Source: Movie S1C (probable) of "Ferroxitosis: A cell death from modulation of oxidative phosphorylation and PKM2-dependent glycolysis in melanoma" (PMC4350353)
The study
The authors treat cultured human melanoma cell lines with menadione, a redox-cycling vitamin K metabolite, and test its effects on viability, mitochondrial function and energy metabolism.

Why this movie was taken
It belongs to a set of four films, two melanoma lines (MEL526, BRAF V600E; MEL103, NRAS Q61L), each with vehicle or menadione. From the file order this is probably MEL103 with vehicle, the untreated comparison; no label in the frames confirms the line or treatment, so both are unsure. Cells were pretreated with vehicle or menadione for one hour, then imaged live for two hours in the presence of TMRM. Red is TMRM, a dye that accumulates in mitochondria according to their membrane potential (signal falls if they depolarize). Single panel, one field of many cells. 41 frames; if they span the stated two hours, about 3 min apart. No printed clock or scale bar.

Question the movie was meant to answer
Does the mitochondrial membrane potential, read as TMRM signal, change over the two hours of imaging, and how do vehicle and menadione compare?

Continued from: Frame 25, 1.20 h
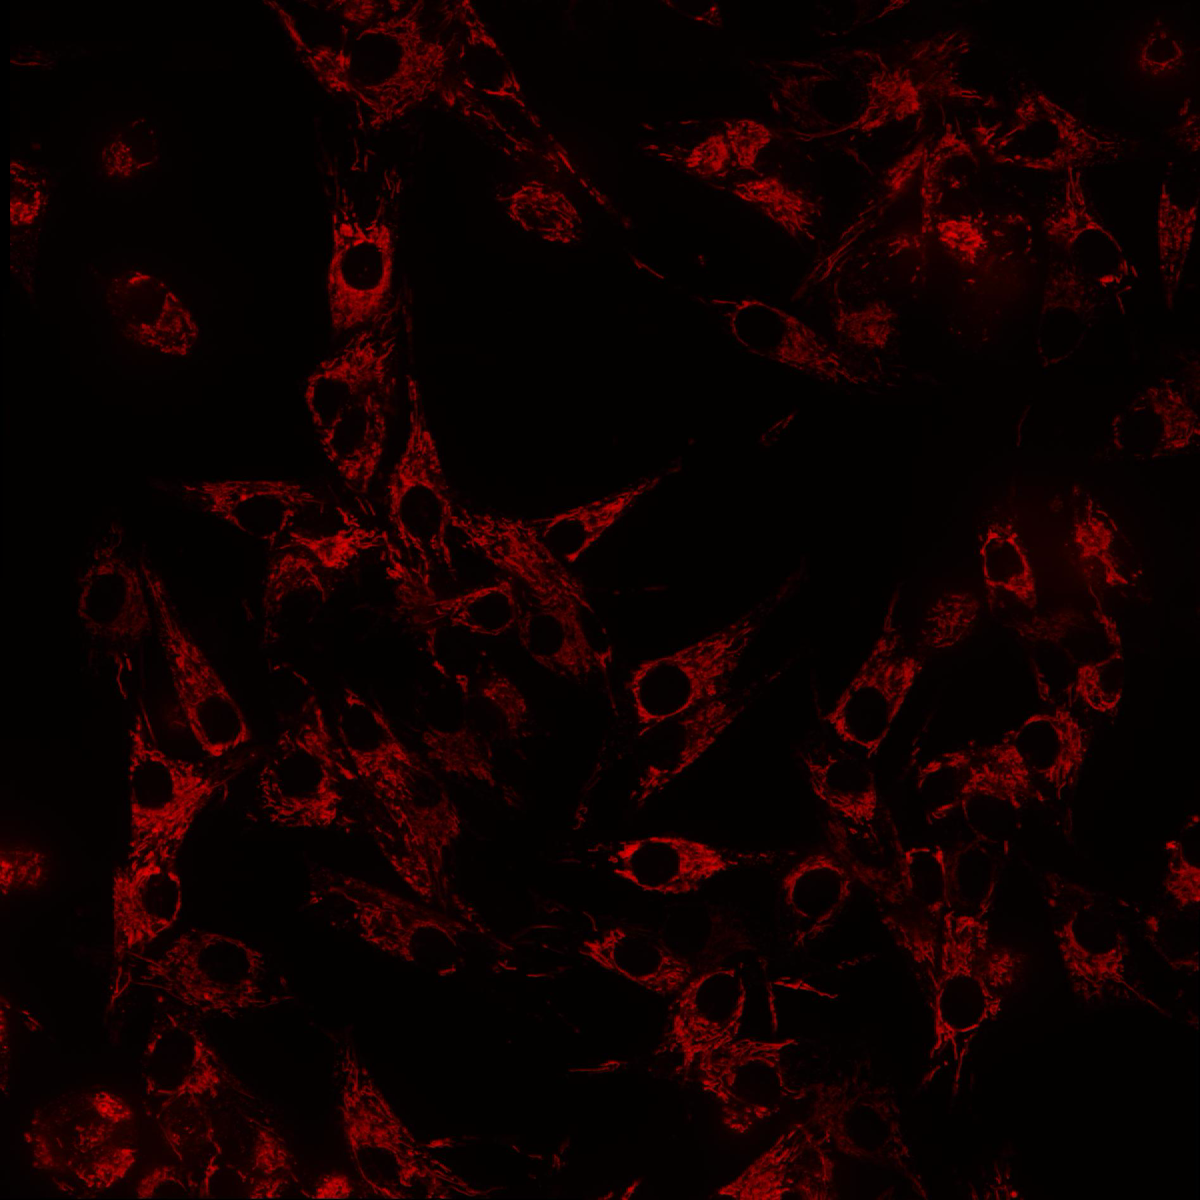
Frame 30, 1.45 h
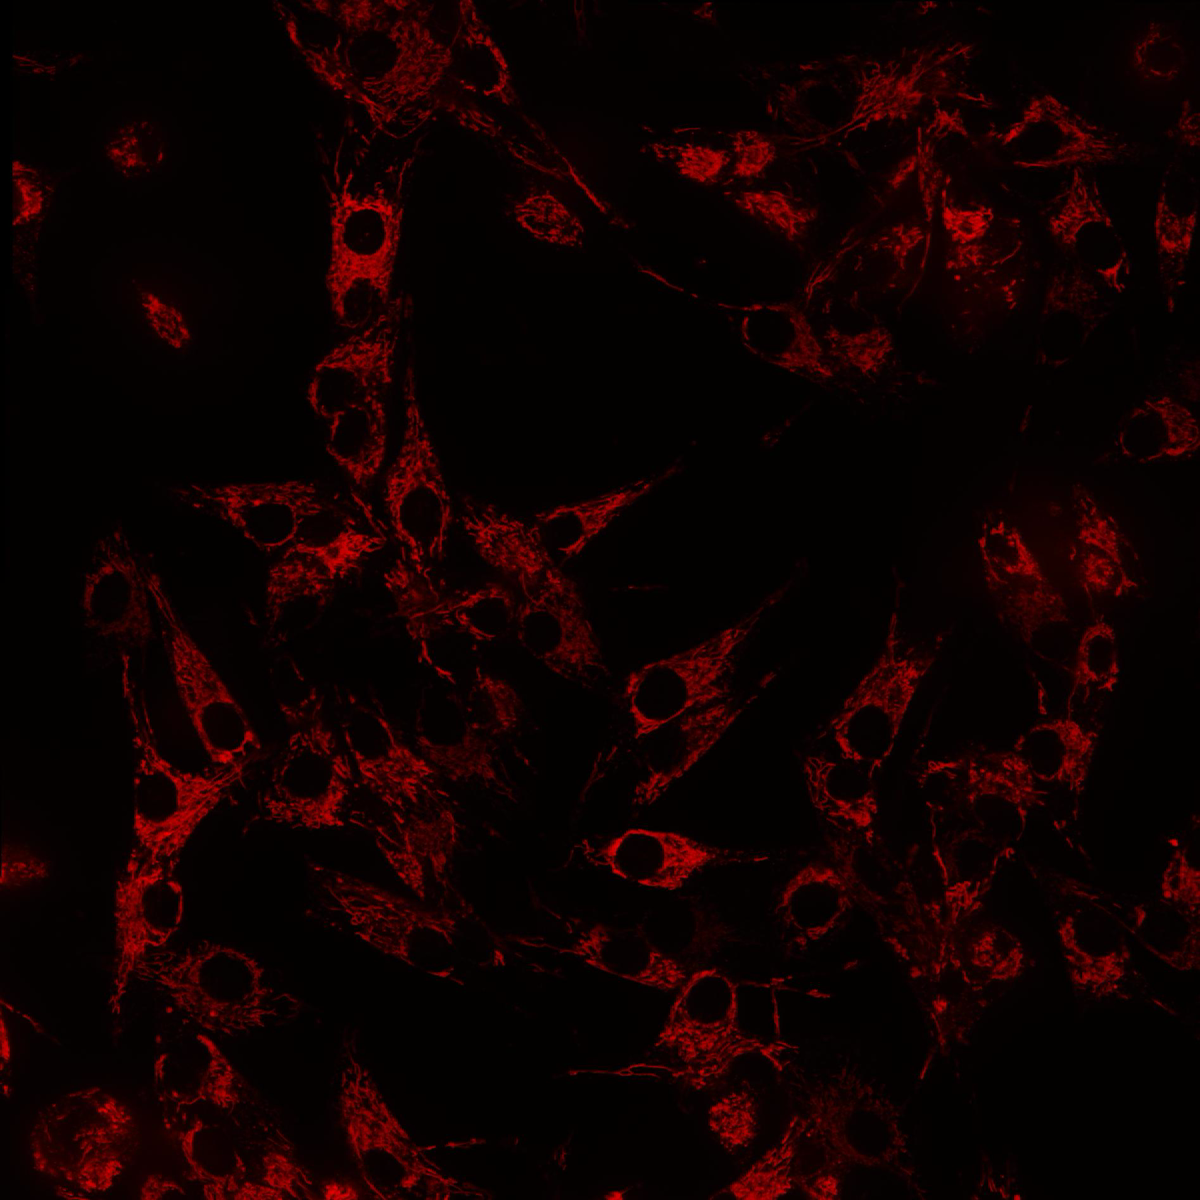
The melanoma cells keep their mitochondria polarized through 1.45 h. TMRM creeps up only a few percent more in this interval, to roughly 55% above the start, with threads still sharp, while individual cells contract and shift.

The isolated oval cell on the left shrinks in steps, most sharply between 1.25 and 1.30 h, and ends as a narrow cluster of bright mitochondria with no visible nucleus. Contraction or rounding probably leaves only its edge in the optical section. The retained TMRM argues against depolarization.

At the lower right, a spindle cell loses its clear nuclear outline between 1.25 and 1.30 h, leaving sparse strands near a compact granular mitochondrial patch. Retraction or lifting out of focus is likely, but local depolarization cannot be excluded where the signal thins.

In the vertical chain, the brightest cell starts to move away from its neighbours, its nucleus advancing most of a nuclear diameter in 15 minutes. A second dark, dye-free area emerges behind it by 1.30 h. This could be a second nucleus, an overlapping neighbour's nucleus or a vacuole; TMRM alone cannot distinguish them. The cell below already holds two such dark areas within one mitochondrial outline, so binucleate cells may be present here.

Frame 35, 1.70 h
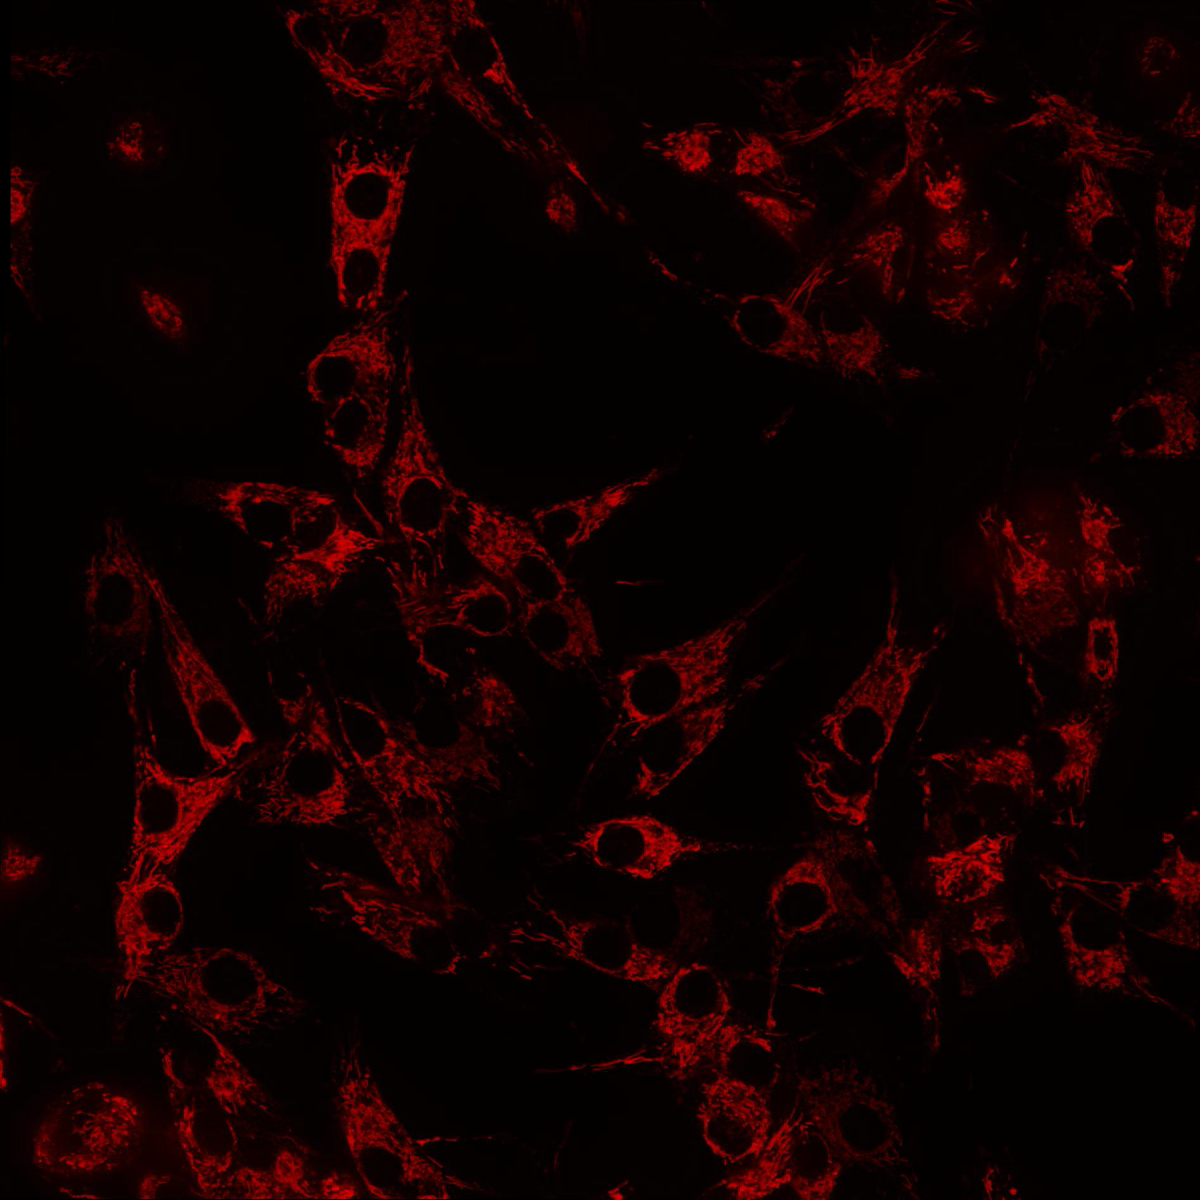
The melanoma cells still sustain their mitochondrial potential at 1.70 h: TMRM is nearly level at about 58% above the start, threads are sharp and nuclei dark, while mitochondria are regrouped as cells change shape.

In the lower right cluster, where signal had thinned, strands and a small patch gather from about 1.50 h into a dense, bright network by 1.65 h. A cell is probably pulling its mitochondria inward or moving into the optical section; either weakens my earlier suggestion of local depolarization there. Organelle crowding would make this network outshine its neighbours without hyperpolarization.

Near the bottom, a compact granular cell enlarges and opens into a mitochondrial ring around a dark nucleus, as if spreading or shifting through focus. Conversely, the small oval cell in the upper middle shrinks between 1.50 and 1.55 h to a TMRM-retaining cluster, probably rounding or lifting.

In the vertical chain, the brightest cell keeps advancing, its nucleus moving nearly another nuclear diameter. Its second dark area travels along behind, now round and enclosed by mitochondria within the same outline, which favours a binucleate cell without proving it.

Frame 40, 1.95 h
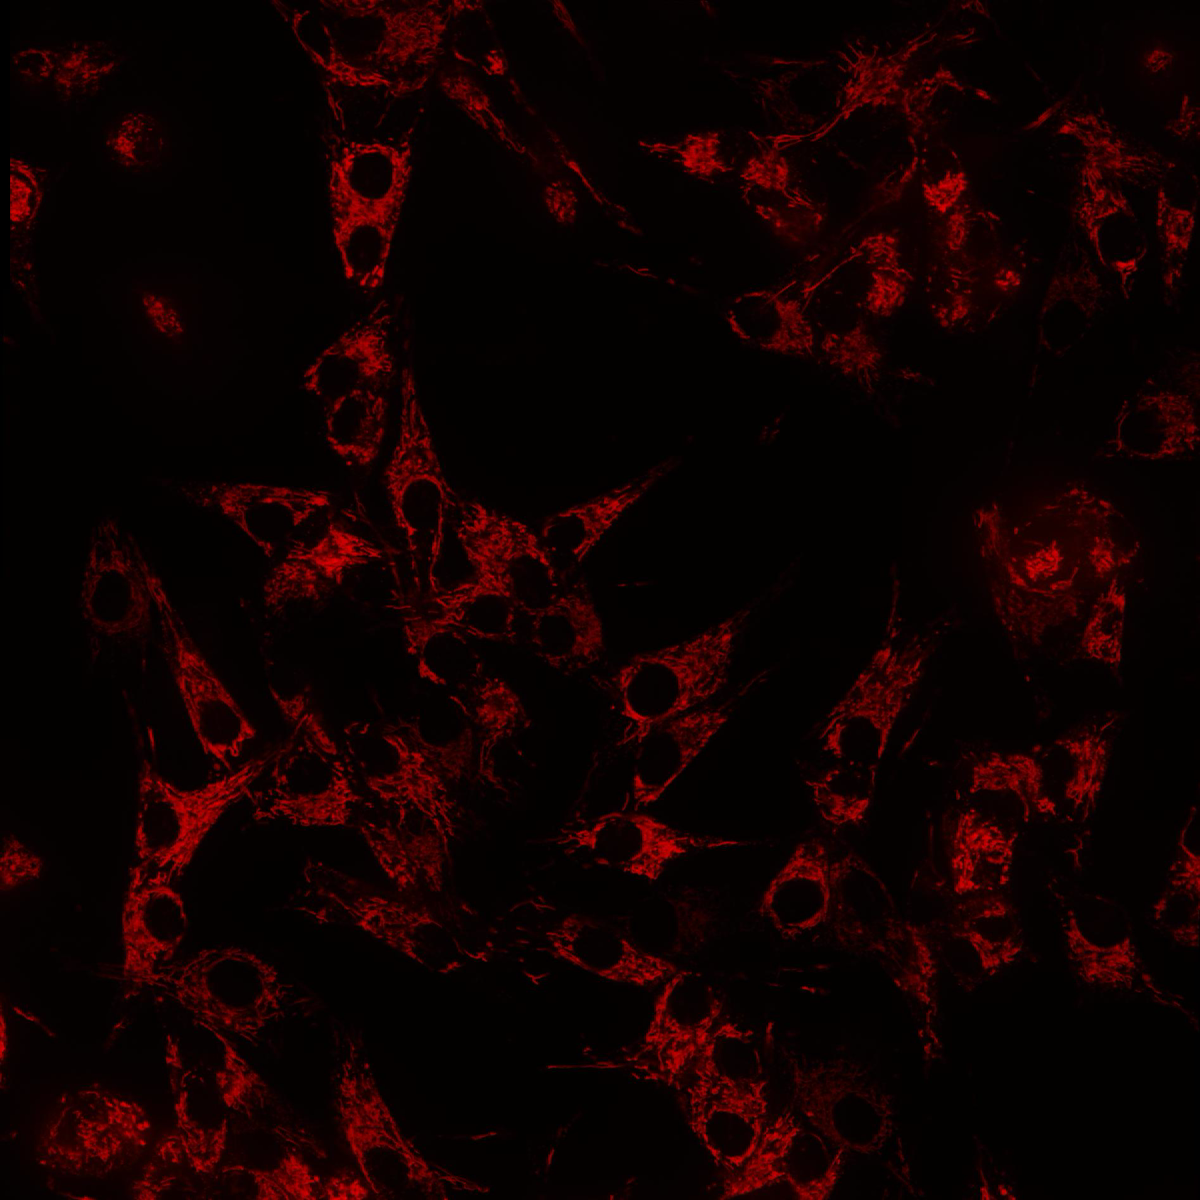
The melanoma cells near the end of imaging still polarized: TMRM stays in threads around dark nuclei, about 60% brighter than at the start and now rising very slowly. Proton pumping has therefore kept pace with leak and ATP synthesis for nearly two hours, and the flattening curve fits dye approaching equilibrium.

In the vertical chain, the brightest cell pulls away from the cell below. Its rear tapers, its mitochondria line up along the direction of travel, and the mitochondria-free gap behind it widens from about 1.75 h. Both dark areas move with it, as expected if they belong to one crawling cell; a thin unlabelled tether could still join the two cells.

In the lower right cluster, the dense mitochondrial network rounds up by 1.80 h, then elongates and develops a darker centre, probably as the cell reshapes around its nucleus. A nearby cell's thin process loses its mitochondrial strand while the perinuclear network stays bright, fitting retraction or inward transport, though focal drift could contribute.

Above this cluster, mitochondria regroup from about 1.85 h into a compact bright clump within a rounded, hazy area. A cell is probably rounding or overlying a neighbour. The haze could be out-of-focus light or some cytosolic dye, so local partial depolarization is not excluded, but the clump clearly retains TMRM.

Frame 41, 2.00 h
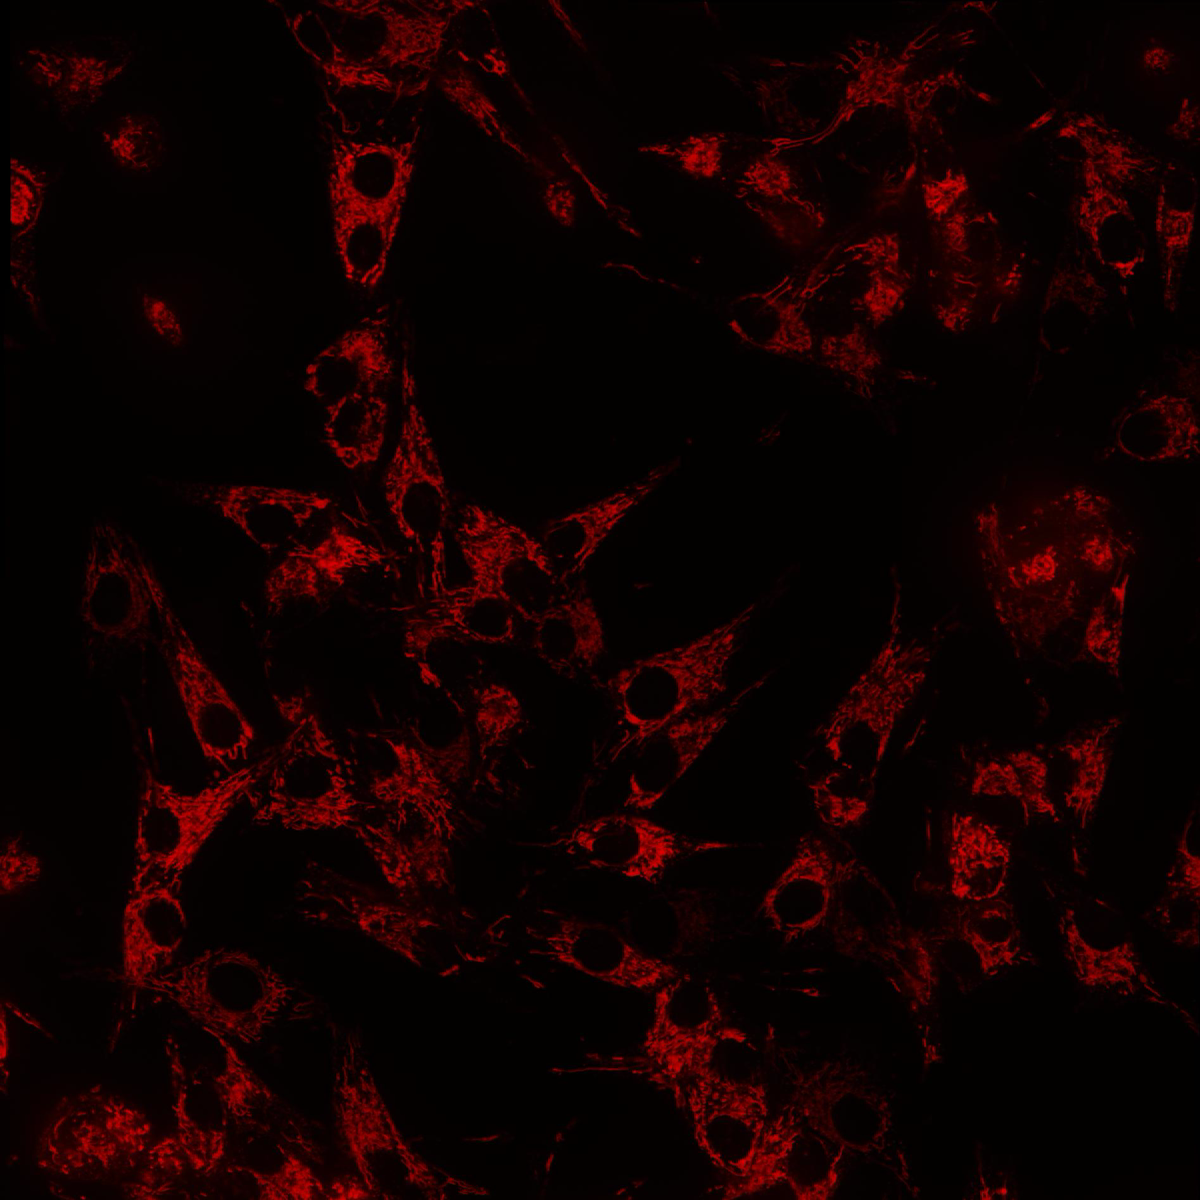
The melanoma cells finish the two hours with their mitochondria still polarized. Over the last 3 minutes TMRM stays in threads around dark nuclei and overall signal is steady, within about 1%; networks that look dimmer are balanced by others that brighten, as expected from small movements through focus.

Local rearrangement continues. In the central group, one cell's loose mitochondrial patch becomes a more compact, rounded cluster, with short strands still scattered below it, probably through inward transport or a small shape change. In the lower right cluster, the dense network draws into a tighter oval, and a clearer mitochondrial ring surrounds the nucleus beneath it. The hazy rounded area above still contains bright clumps, so any depolarization there remains partial at most.

Across the film, cells retract, round and crawl while mitochondrial TMRM climbs by about 60%, fastest in the first hour. That is the opposite of depolarization, but a rise in both dye and time cannot be read as hyperpolarization: slow loading or warming could produce it. Without a depolarizing calibration such as FCCP, a modest fall hidden under continued loading could be missed.

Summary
These melanoma cells sustain a mitochondrial membrane potential by pumping protons out of the matrix. TMRM accumulates according to that voltage, so its retention in threads around dye-free nuclei for two hours shows that pumping keeps pace with leak and ATP synthesis. The signal is not flat: mitochondrial TMRM climbs about 48% in the first hour and about 10% more in the second, ending some 60% above the start. Most cells followed over time brightened, by unequal amounts. A rise that slows like this fits dye still equilibrating across the plasma membrane and into the matrix. Warming could add to it, since TMRM fluorescence rises nearly linearly from 25 to 37 °C in cardiomyocytes (PMC10627182). A real rise in potential is possible but not needed.

Cell shape and mitochondrial placement also changed. A spindle cell retracted a long process in about 3 minutes before 0.40 h. By 1.00 h another was advancing with its nucleus and mitochondria moving together. The isolated oval cell on the left contracted from about 1.15 h to a bright, nucleus-free optical slice by 1.45 h. In the vertical chain the brightest cell advanced about two nuclear diameters in the second hour and drew away from the cell below. Microtubule motors and actomyosin probably drive this, but neither was labelled.

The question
Yes, TMRM changes, but upward: there is no field-wide loss at any time. Local dimming mostly accompanied movement or focus change, and the hazy rounded area on the right at 2.00 h leaves local partial depolarization possible. The companion films, identified only by file order, behave alike. The probable menadione film of the same line gains about 50% by 1.85 h, against 59% here over the same time. The other line gains about 2.8-fold with probable vehicle and 2.3-fold with probable menadione. Neither menadione film starts dimmer than its vehicle partner. This supports the caption's statement that menadione does not depolarize the mitochondria over this period, and a rise shared by all four films points to dye loading or conditions rather than treatment. One field per condition, unknown matching of settings and no FCCP calibration mean modest differences could be missed.

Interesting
1. Some cells may be binucleate. In the vertical chain, the brightest cell shows one dark nuclear area at 0.00 h and two that travel together within one mitochondrial outline from 1.70 h, and the cell below holds two throughout. Failed cytokinesis is plausible: zebrafish melanocytes expressing NRAS Q61L or BRAF V600E are often binucleate (PMC9287415). An overlapping cell or vacuole remains possible. Moderately sure. Test with DNA and membrane labels in z-stacks.

2. Mitochondria far from the cell body may stay energized on their own. A small strand beyond the tip of a central spindle cell's process holds TMRM throughout, brighter than at the start at 1.70 h but shorter and dimmer by 2.00 h, while the field brightens. It may power local adhesion or protrusion. Its persistence is fairly certain, its role a guess. Test with a membrane label, a local ATP sensor and disrupted mitochondrial transport.

3. Large rounded bodies with clumped mitochondria and diffuse haze appear at the lower left by 1.20 h and on the right by 2.00 h; similar ones occur in the probable menadione film of this line. They could be rounding, overlying or stressed cells. Unsure. Test with z-stacks, a potential-independent mitochondrial marker, and mitosis and death reporters.

